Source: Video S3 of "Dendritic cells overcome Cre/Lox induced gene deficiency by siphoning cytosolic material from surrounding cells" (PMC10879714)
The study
The authors ask whether and how dendritic cells (DCs) take up RNA and protein from living neighbouring cells, using mouse models and co-cultures of DCs with labelled donor cells.

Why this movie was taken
It is one of several live confocal time-lapses made to look at the physical interaction between DCs and donor cells. MutuDC1 cells, a mouse DC line expressing GFP (green), are cultured with donor cells, according to the text COCA mouse keratinocytes. Magenta is most likely the donor label SYTO62, a nucleic acid dye used to follow RNA; the paper also uses a violet protein dye in some co-cultures, and the frames carry no label to settle this. The grey background appears to be transmitted light. No inhibitor treatment is mentioned. Single panel, 153 frames, kept at 37°C and 5% CO2. Frame interval, total duration and scale are not given.

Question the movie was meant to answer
How do DCs and donor cells behave where they meet, and what happens to the shape of the DCs and to the donor label there?

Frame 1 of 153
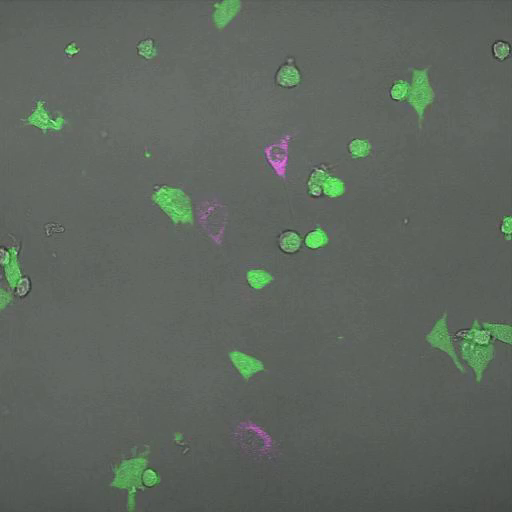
Dendritic cells are sampling cells: they crawl, extend and retract actin-driven protrusions, and take up material that they can process and present to T cells. They are best known for engulfing dying cells and soluble antigen. This experiment asks whether they can also acquire RNA or protein from living neighbours, so the place to watch is the contact between a GFP-expressing MutuDC1 cell and a labelled donor, probably a COCA keratinocyte.

The culture is sparse, with many DCs and only three clearly labelled donors. The DCs are in mixed states: some are spread and angular with tapering tails or fine spikes, as expected of adherent, probably migrating cells, while others are round and either loosely attached, dividing or unhealthy. The donors are flattened and attached, which suggests they are alive. Their label is granular and concentrated around a largely unlabelled nucleus. That fits cytoplasmic RNA, but dye held in membranes, mitochondria or vesicles, or a protein dye, could look similar.

One broad DC lies almost against a weakly labelled donor, with at most a narrow gap between them, making this the likeliest early contact. No DC yet contains obvious donor label, so this frame is a useful pre-transfer baseline.

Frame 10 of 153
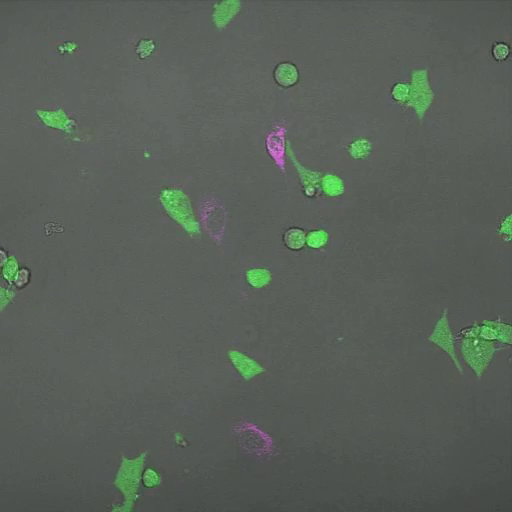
A DC that had been rounded and ruffling has polarised and sent one long, tapered protrusion to the most strongly labelled donor. The cell stayed compact for the first half of this interval, then the arm appeared within about two frames and lengthened until its tip lay against or very near the donor's flank. Such rapid, directed extension probably reflects local actin assembly, while the cell body stays beside its bright DC neighbour. Chance probing or guidance by donor cues could both explain the direction. This also shows that at least one round DC was viable.

The donor narrows and its upper arm shifts away as the protrusion arrives, perhaps from its own motility or a response to contact. The broad DC I flagged earlier elongates alongside the weakly labelled donor, with a thin leading edge, but makes no clear grip on it, so the new arm is now the better contact to follow. Neither DC shows convincing donor label, so this is approach and probing, not yet uptake.

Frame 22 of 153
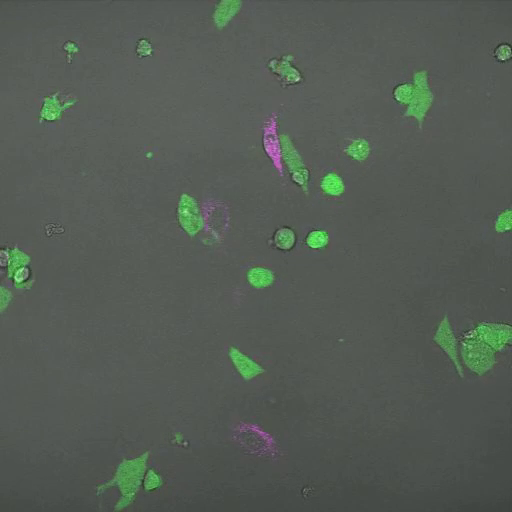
The DC that probed the strongly labelled donor has turned a tip contact into a side-by-side one. Its arm widened over the first few frames, then the cell body flowed forward away from its bright DC neighbour, so a flattened DC now lies along the donor's flank. This probably combines actin-driven spreading with adhesion at the contact. The donor has become longer and thinner but keeps its granular label, which argues against killing or whole-cell engulfment.

The broad DC has shortened and now abuts the weakly labelled donor. Between frames 20 and 22 a faint, curled GFP-positive sheet appeared at the donor's lower end, probably a thin DC lamella reaching around or beneath it. Neither DC shows convincing donor label.

Elsewhere, a DC in the left-hand cluster extends around a rounded, unlabelled cell, through either engulfment or overlap. The smooth round DC near the top has become lobed late in the interval, which could mean activation or blebbing death.

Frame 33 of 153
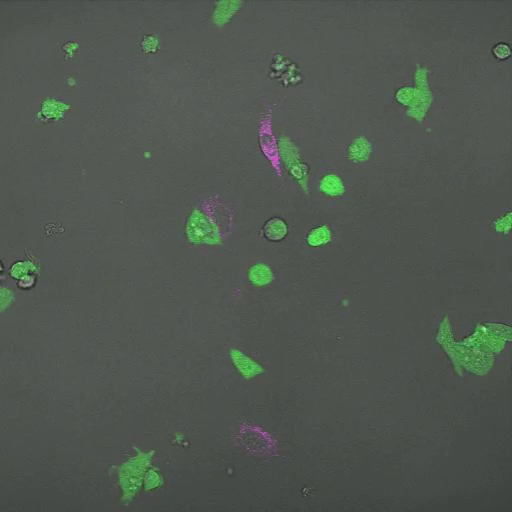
The broad DC has consolidated its contact with the weakly labelled donor. The faint sheet at the donor's lower end became a brighter lobe by frame 24, joined to the DC by a narrow waist, then merged into the cell body by about frame 29. This supports a DC lamella that filled with cytoplasm, though a small second DC tucked against the first is possible. The DC is now a wedge with a long edge against the donor, probably through actin-driven spreading and adhesion. The donor keeps its outline and granular label, and no clear label appears inside the DC.

The strongly labelled donor and its DC stay side by side with little change, so this contact is sustained.

The lobed DC near the top fragments into small, weakly GFP-positive beads, favouring apoptotic blebbing over activation. In the left-hand cluster, the rounded cell now lies largely outside the DC, so my engulfment option looks wrong; overlap or a transient hold fits better.

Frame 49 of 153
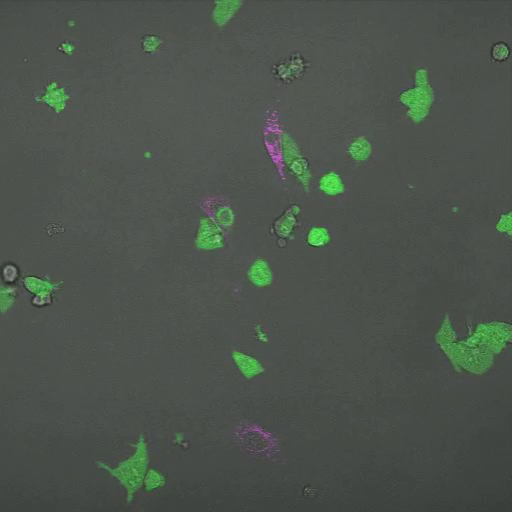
The broad DC sends a new GFP-positive body across the edge of the weakly labelled donor. A small knob pushes out of the DC over the donor's unlabelled centre at frames 34–35 and fades by 37. A faint patch follows at 38, forms a ring by 39, and then flips between filled and ring-like, while the donor's edge stays visible as a line between it and the DC. The connected knob favours a DC protrusion passing over or beneath the donor, but a small second DC settling there remains possible. A ring could mark a cup or vacuole rim, or GFP-rich cytoplasm around a dimmer interior, so it doesn't establish engulfment. The donor's visible label is now mostly on the opposite side, through displacement, masking or loss. A pale granule cluster inside the DC shows no consistent excess of donor dye, so it is probably the DC's own refractile material.

The strongly labelled donor keeps its partner alongside, so that contact remains stable.

In the left-hand cluster, the DC elongates and moves away with the rounded cell still attached, making adhesion likelier than simple overlap. The round central DC elongates by frame 44, then buds lobes, suggesting blebbing, perhaps early death.

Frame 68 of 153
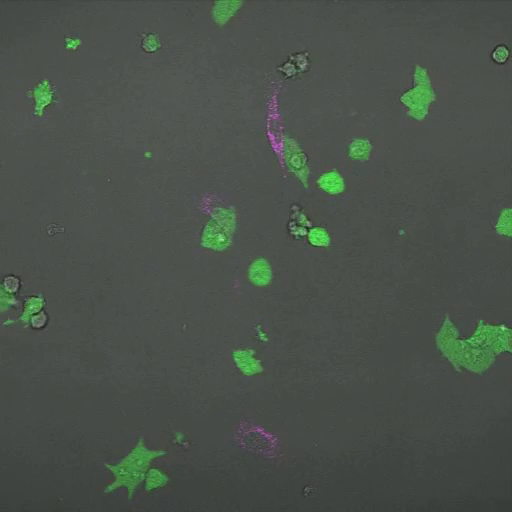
The broad DC joins the ring-like body into one continuous GFP-positive cell. The body still flips between ring-like and filled until about frame 64, while its boundary with the DC fades from about frame 58, leaving a dimmer, grainy region over the donor's former nuclear side. The donor's edge remains as a fine line across the merged cell. The merged cell holds no more total GFP than the DC did at the start, so I favour one DC advancing across that edge, over or beneath the donor, although a second DC pressed tightly against it remains possible. The donor's visible label shrinks to a patch at the DC's edge. Masking, displacement, loss or uptake could explain that, but no distinct labelled granules appear inside the DC.

The strongly labelled donor lengthens away from its partner, which stays on its lower flank, so stable contact does not immobilise it.

In the left-hand cluster, the DC spreads around the rounded cell, with GFP overlapping it by frames 62–65, then contracts and leaves it at its edge: a reversible hold, not completed engulfment. The central blebbing DC breaks into beads, supporting apoptosis; these now touch a bright DC, without visible uptake.

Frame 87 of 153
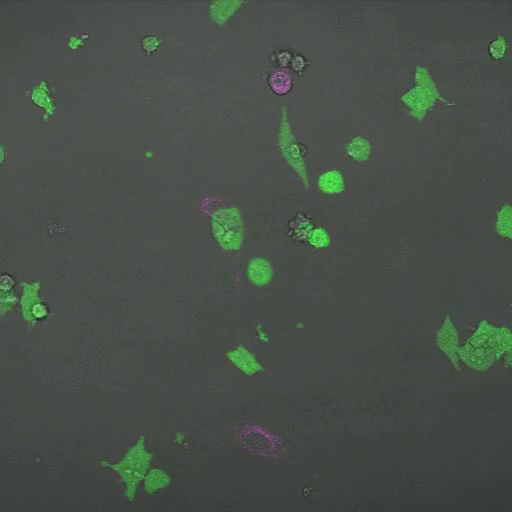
The strongly labelled donor abruptly ends its long contact with the DC. It is still stretched along the DC at frame 74, held only by a thin tail at 75, and free at 76; by 77 it is compact, and it rounds into a sphere by about frame 84. It keeps its label and shows no obvious blebs. The tumbling apoptotic remains reach its upper end at about frame 72, just before it lets go, so that touch, mitotic rounding, loss of adhesion or early death could all explain this.

The DC becomes a slender spindle. Its tip keeps advancing after the contact has broken, almost reaches the donor again at frames 80–83, then withdraws by 87, which points to active extension rather than only being drawn out. It carries no visible donor label, so prolonged contact left no detectable transfer here.

The broad DC still covers much of the weakly labelled donor, with little change in the exposed label.

In the left-hand cluster, GFP spreads across the rounded cell from about frames 74–77. It is as strong there as in the surrounding DC, with no dark hole, so the DC probably lies over or under the cell rather than having swallowed it.

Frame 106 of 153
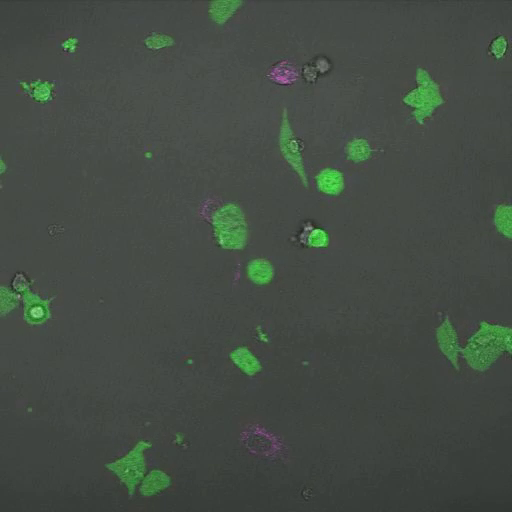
The DC in the left-hand cluster now carries the rounded, unlabelled cell within its outline, but probably above or below it rather than inside. That cell moves from the DC's edge at frame 87 to well within it by about frame 90, just as the DC throws out a long, thin arm, which it retracts by about frame 100. GFP stays as strong across the rounded cell as around it, whereas a swallowed, unlabelled cell should leave a dark hole. This favours adhesion with overlap over phagocytosis, although one plane can't settle it. A process from the same DC touches a second rounded cell by frames 103–106.

The strongly labelled donor flattens into a ragged oval from about frame 93, keeping its granular label and showing no division. That favours reattachment after rounding over mitosis or death.

The broad DC spreads by nearly a fifth and becomes more uniformly GFP-positive over the weakly labelled donor, whose exposed label looks slightly fainter. The donor's edge now runs along the DC's outer margin, so most of the DC has crossed onto the donor's side. No donor granules are evident inside the DC, so masking, bleaching or loss remain as likely as transfer.

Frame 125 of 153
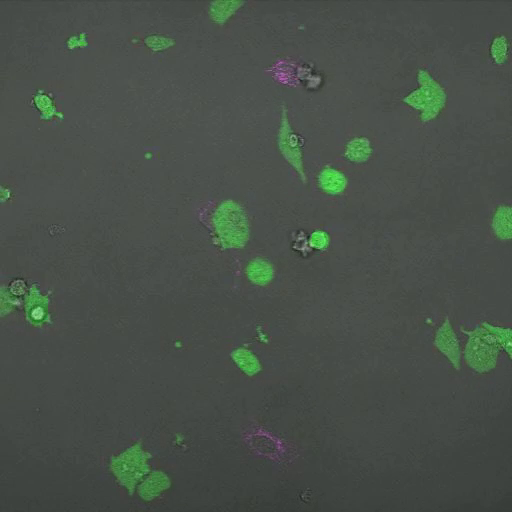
The DC in the left-hand cluster keeps the rounded cell within its outline while it changes shape and grows short spikes, so their adhesion is durable. GFP remains undiminished across the rounded cell, which shows no breakdown, so overlap still fits better than phagocytosis. The DC's process lets go of the second rounded cell by about frame 115, so that touch was transient. That cell stays between the two DCs and looks faintly GFP-positive from frame 119, perhaps through DC overlap or its own weak GFP.

The strongly labelled donor spreads further and develops a ragged, pointed margin with its label drawn into streaks, consistent with continued respreading. The apoptotic remains, two rounded bodies, tumble along its side without being cleared, while its former DC partner stays detached.

The broad DC covers much of the weakly labelled donor and begins to push small ruffles past the donor's edge by about frame 118, which suggests renewed local actin activity. The donor's exposed rim persists without visible donor granules in the DC. The uncontacted lower donor also stays labelled as it elongates, offering a useful comparison.

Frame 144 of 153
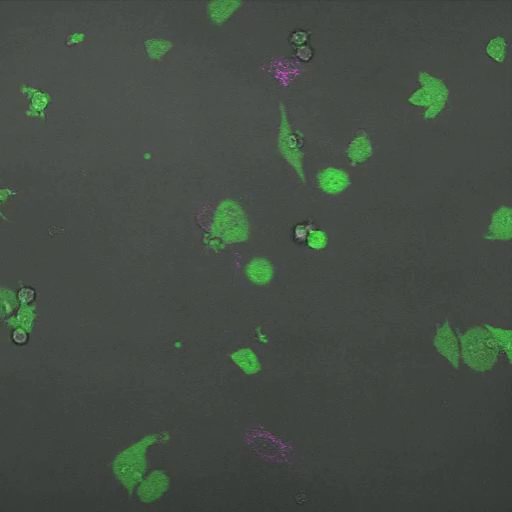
The rounded cell slides off the DC in the left-hand cluster: it shifts to the DC's edge by frame 131 and sits outside its GFP outline, intact and largely unlabelled, by frame 138. This fits a cell that had been riding over or under the DC, though expulsion of a swallowed cell can't be excluded. The DC then stretches between this cell and the second rounded one, so adhesion persists.

The broad DC enlarges its ruffles into a frilled, lobed margin at the weakly labelled donor's lower end from about frame 127 and keeps reshaping it, probably through actin-driven ruffling. A line continuous with the donor's rim separates the frill from the smooth DC body, so the body now lies mostly on the donor's side of that edge. No donor granules are evident inside the DC.

Near the bottom, another DC sends out a curved arm between frames 131 and 135. Its tip reaches a small GFP-positive fragment, which is drawn toward the DC and then appears attached, suggesting debris capture without proving ingestion.

The strongly labelled donor keeps its spread area and granular label while its margin stays ragged, and the two apoptotic bodies roll to its far side.

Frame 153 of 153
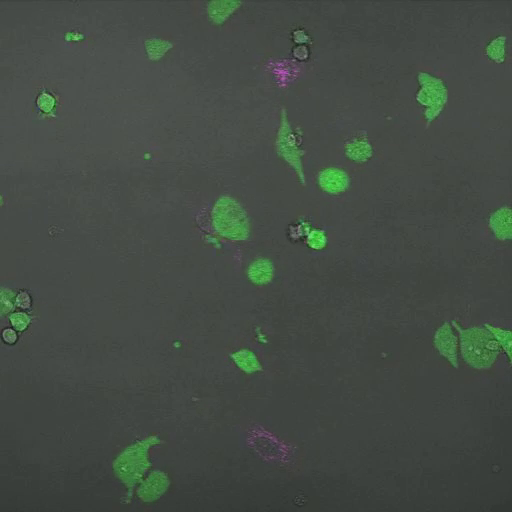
The broad DC ends its burst of ruffling and withdraws most of the frilled margin from outside the weakly labelled donor's edge. The lobes are still reshaping at frame 149, then shrink by frame 153 to a small GFP-positive patch at the donor's lower edge, while the DC body stays a smooth oval on the donor's side. This patch could be a lamella joined by a strand too thin to see, a fragment left behind, or part of a small second cell. The donor keeps its faint rim of label, and no donor granules are evident inside the DC.

In the left-hand cluster, the DC sends out an arm around frame 149, retracts it and rounds up between the two unlabelled cells, both still outside it. This supports adhesion over lasting engulfment.

Near the bottom, the debris fragment is no longer distinct at the DC's shortened arm, so capture is possible but unproven. The strongly labelled donor stays attached and labelled. The movie therefore shows repeated DC probing, with donors surviving contact, but no clear label transfer; small amounts could go undetected at this resolution.

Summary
Dendritic cells sample their surroundings with probably actin-driven protrusions, and contact can end in adhesion, overlap or release. By frame 8 a compact DC had sent an arm to the strongly labelled donor, and by frame 22 its body lay along the donor's flank. This contact lasted until frames 75–76, when the donor pulled free and rounded up. The DC, now a slender spindle, nearly reached it again at frames 80–83, then withdrew. The donor appeared to reattach from about frame 93 and kept its granular label to the end.

The broad DC crossed the edge of the weakly labelled donor in steps. A lobe merged into its body by frame 29, and a knob and ring-like body followed between frames 34 and 68. The merged cell held no more GFP than the DC had at the start, which favours one spreading cell, though a second DC can't be excluded. Most of the DC then lay on the donor's side of that edge. It ruffled from about frames 118–149 and mostly withdrew the ruffles by frame 153.

Two DCs broke up in a way that fits apoptosis. In the left-hand cluster, a DC overlapped a rounded cell, with undiminished GFP across it, then left it outside by frame 138. That fits a cell riding over or under the DC better than phagocytosis.

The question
The movie answers partly. It clearly shows DCs changing shape at donor contacts: arm extension and side-by-side spreading (frames 6–33), stepwise crossing of a donor's edge (22–108), renewed extension after separation (76–83) and ruffling (118–153). Donors survive as attached or reattaching cells, and one moves and changes shape while touched.

It does not show label transfer. The covered donor's visible label falls by roughly three quarters, gradually and from early in the movie, but no distinct donor granules appear inside the DC, and a pale granule cluster there shows no consistent excess of donor dye. The uncontacted lower donor dims by only about 15%, so bleaching or general dye loss probably explains only a small part; masking, displacement, focus or local loss could explain the rest. A single plane cannot show whether the DC lies over or under the donor, and small transfers could be missed. In a sister recording, another DC spreads across a donor's nuclear region while the donor's ring of label stays visible, so this position is not unique to one pair.

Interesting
First, the strongly labelled donor rounded abruptly during DC contact, then flattened again (frames 74–106). Apoptotic remains touched its other end from about frame 72, so DC traction, signals from either contact, or spontaneous rounding are all possible. I am confident of the event, not the cause. Comparing rounding rates with and without DCs or debris, and with integrin blockade, would test it.

Second, apoptotic remains touched a bright DC from about frame 64 to 153 without visible clearance. That DC may be a poor phagocyte, or the remains may lack accessible "eat-me" signals. My confidence is moderate, because partial uptake could be hidden. Annexin V and a pH-sensitive dye on the remains would test this.

Third, a faint labelled patch without GFP persists between the broad DC and the round DC below it. It stretches into a strip toward the broad DC at about frames 92–131 and lies nearer that DC by the end. It could be a very weakly labelled donor or shed donor material. Keratinocyte RNA reached Langerhans cells poorly across a 0.4 μm membrane (PMC9647004), so small vesicles seem an unlikely route, but larger fragments could matter. My confidence is low. A membrane dye and z-stacks would distinguish cell from fragments.

